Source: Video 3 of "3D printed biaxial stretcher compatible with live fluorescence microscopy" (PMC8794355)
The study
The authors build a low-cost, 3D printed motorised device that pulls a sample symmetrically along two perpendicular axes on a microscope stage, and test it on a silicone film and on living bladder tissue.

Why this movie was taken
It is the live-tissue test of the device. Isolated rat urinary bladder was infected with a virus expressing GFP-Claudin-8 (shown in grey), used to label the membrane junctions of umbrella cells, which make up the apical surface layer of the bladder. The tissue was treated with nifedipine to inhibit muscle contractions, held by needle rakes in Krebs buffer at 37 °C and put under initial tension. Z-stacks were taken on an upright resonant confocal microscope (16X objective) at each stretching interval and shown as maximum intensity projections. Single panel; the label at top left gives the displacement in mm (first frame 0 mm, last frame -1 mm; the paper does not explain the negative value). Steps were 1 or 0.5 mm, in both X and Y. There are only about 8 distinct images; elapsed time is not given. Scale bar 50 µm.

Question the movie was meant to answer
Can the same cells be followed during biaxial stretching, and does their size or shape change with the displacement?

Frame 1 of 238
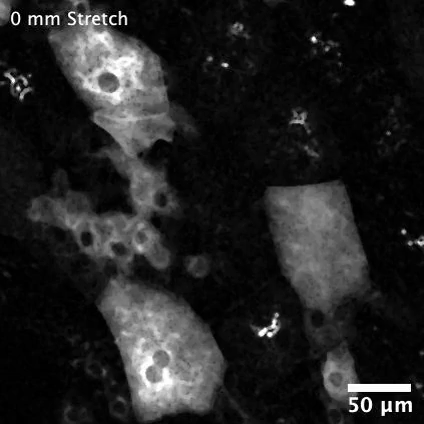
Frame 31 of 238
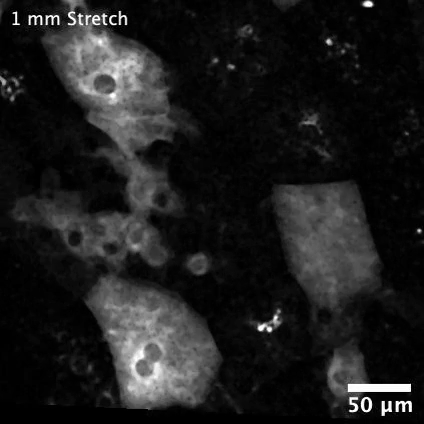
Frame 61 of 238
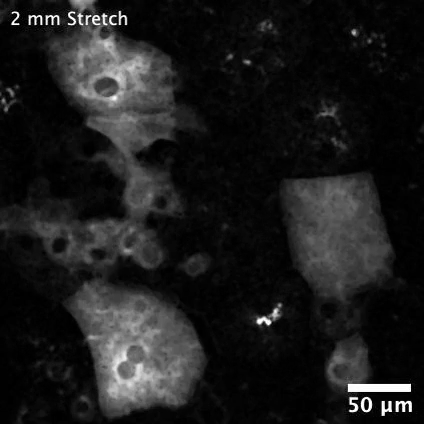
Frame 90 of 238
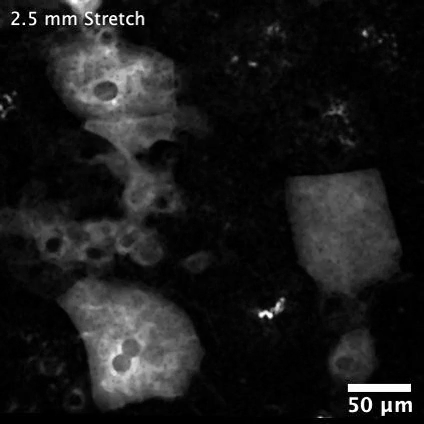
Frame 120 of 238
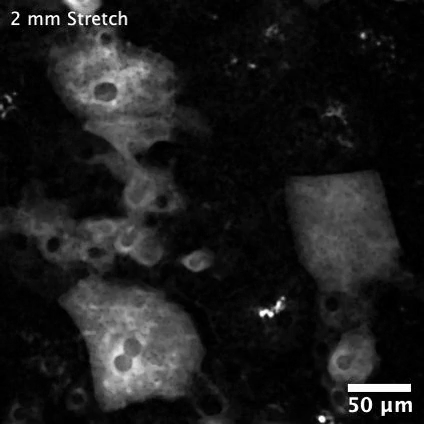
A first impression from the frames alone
The patch shears in the plane as well as stretching, and the shear reverses. The notes describe stretch across the cells' short axis, but the frames also show shear. By my rough reading, the sideways offset between the upper cell's nucleus and the binucleate cell's nuclei falls to about half by frame 90. Stretch along that direction alone should have increased it. The offset stays low in frames 120 and 150, partly returns by 180, and is back near its starting value at 209. The right-hand column changes in the same sense, but less. Inference: the local principal stretch axis is oblique to the direction of widening, so junctions of different orientation carry different loads. Fibre direction in the wall or unequal rake grip could cause this in a nominally symmetric pull.

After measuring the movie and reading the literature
Bladder patch stretches slantwise and shears, not evenly
In one patch of living rat bladder lining, nominally pulled equally along two perpendicular directions, the image stretched mainly along one slanted direction and sheared by about 12 degrees, and the shear went away on release although the patch did not regain its original size; why is not tested.

The movie asks whether the same bladder surface cells can be followed while the tissue is pulled equally in two directions. They can, and their relative positions give the local deformation. Everything here rests on one tissue, one field and eight stills. No z-stack, rake image or collagen image is available, so tilt cannot be corrected and the cause cannot be tested.

What is seen: the first reader's offset is real. Between the upper nucleus and the binucleate pair it falls from 47.5 to 19.6 px at peak stretch, recovers to 41.4 at 0 mm and overshoots to 52.1 at -1 mm. Nine of nine near-vertical landmark lines turn one way and ten of ten near-horizontal lines turn the other, so this is shear, not rotation. A fit to 21 landmarks gives 1.27 stretch along an axis 20 degrees from horizontal, 0.92 across it, and shear of -12.3 degrees. An intensity-based fit agrees, and four of four half-fields shear. The patch does not close its cycle: at 0 mm it ends 15% shorter vertically.

Frames were moved and rotated in processing, but that did not create the shear. Two of two published panels match the movie up to scale and small rotation, and they shear by 15 degrees relative to each other. Tilt is less secure. A small cell lengthens along the tissue axis at peak, but not on unloading, and a nucleus's long axis does not reach the tissue axis. Tilt may therefore contribute.

The interpretation is partly supported. A slanted stretch axis in image coordinates is shown; its relation to the rakes is not. The silicone sheet also shears reversibly on this device, about 4 degrees, and only when Y is pulled, so rake geometry can produce the effect. It does not reach the tissue's 12 degrees, which leaves room for slip, loss of load in y, or fibre direction. I favour uneven load transfer at about even odds. The claim about loads on junctions is untested.

The source paper reports perimeter and area only; Fig. 23D and E show the shear without comment. Panel D, called unstretched, is the final post-unloading image, and its scale bar differs from the movie's by about 1.2-fold. The nearest opened work, PMC12974790, already uses principal strain under biaxial pull to infer fibre direction. What is left is a measured example in one bladder patch, useful mainly as a caution that nominally biaxial pull was locally far from equal.

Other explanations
A. Tissue fibre direction or anisotropy (about 25% as main cause). For: shear exceeds silicone. Against: incremental loading axis wanders (-9, -30, -13 deg), which is not what one fixed axis predicts. Not tested: no collagen image, no rotated sample.
B. Image axes rotated relative to the rakes, so 'shear' is unequal stretch seen at an angle (about 15%). For: camera angle unstated; frames were rotated in processing (sloping border, frame 31). Against: incremental axis not constant. The unequal stretch would remain.
C. Tilt or unfolding in the maximum projection as the main cause (about 10%). It would need about 38 deg tilt change for 1.27 (calculation). Against: half-fields agree (4 of 4); one small rounded cell goes from aspect 1.09 to 1.48 with its axis at -22 deg at peak. Weakening that evidence: on unloading the same cell's axis is -3 and +4 deg while the tissue axis is still -20 and -16; the upper nucleus's long axis reaches only +1 deg, not -20; the lower nucleus could not be measured. So cell shape is mixed evidence (1 of 2 objects matches, at peak only), and a tilt contribution is open.
D. Rigid rotation or registration artefact: excluded (<1%).
E. Active contraction, creep or rake slip for the failure of y to recover: untested.

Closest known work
PMC12974790 (opened), nearest: biaxial pull with strain mapping of human hip capsule; reads collagen direction from principal strain and checks shear. Same idea; differs in tissue, centimetre scale and verified load uniformity.
PMC12353401 (opened): stretched Xenopus explants with uneven cell strain; uniaxial, no oblique axis in the passages read.
PMC8794355 (opened, source): same data, shear visible but unreported.
PMC9322858 (abstract only): rig misalignment can be read from strain distribution in engineering specimens.
Left as new: only the measured oblique strain and its partial reversal in one bladder-lining patch at cell scale. The 10 searches found no bladder biaxial-shear paper; the source's ref 11 was not found, so absence from print is not established.

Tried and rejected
Rigid rotation (24.6 px residual vs 4.4 affine) and rotation plus axis-aligned stretch (16.1 px) rejected. Affine registration distortion rejected. One fixed oblique axis for every step rejected. Cell shape as a clean tilt test did not work: results mixed, lower nucleus mask merged with its neighbour. Corner tracking of the rectangular cell underestimates width (84 px tracked vs about 94 by eye at peak), so stretch of that cell is underestimated. A fit from Fig. 23D to frame 209 using tracked rather than by-eye points gave larger residual (3.3 um) and shear 1.8 deg, and E to 90 gave 4.7 um and 1.6 deg, still small beside 15 deg. Threshold area of cell 2 was noisy (peaked at 2 mm, not 2.5); cell 3 went 5522, 6153, 4802 um2 at frames 1, 90, 209.

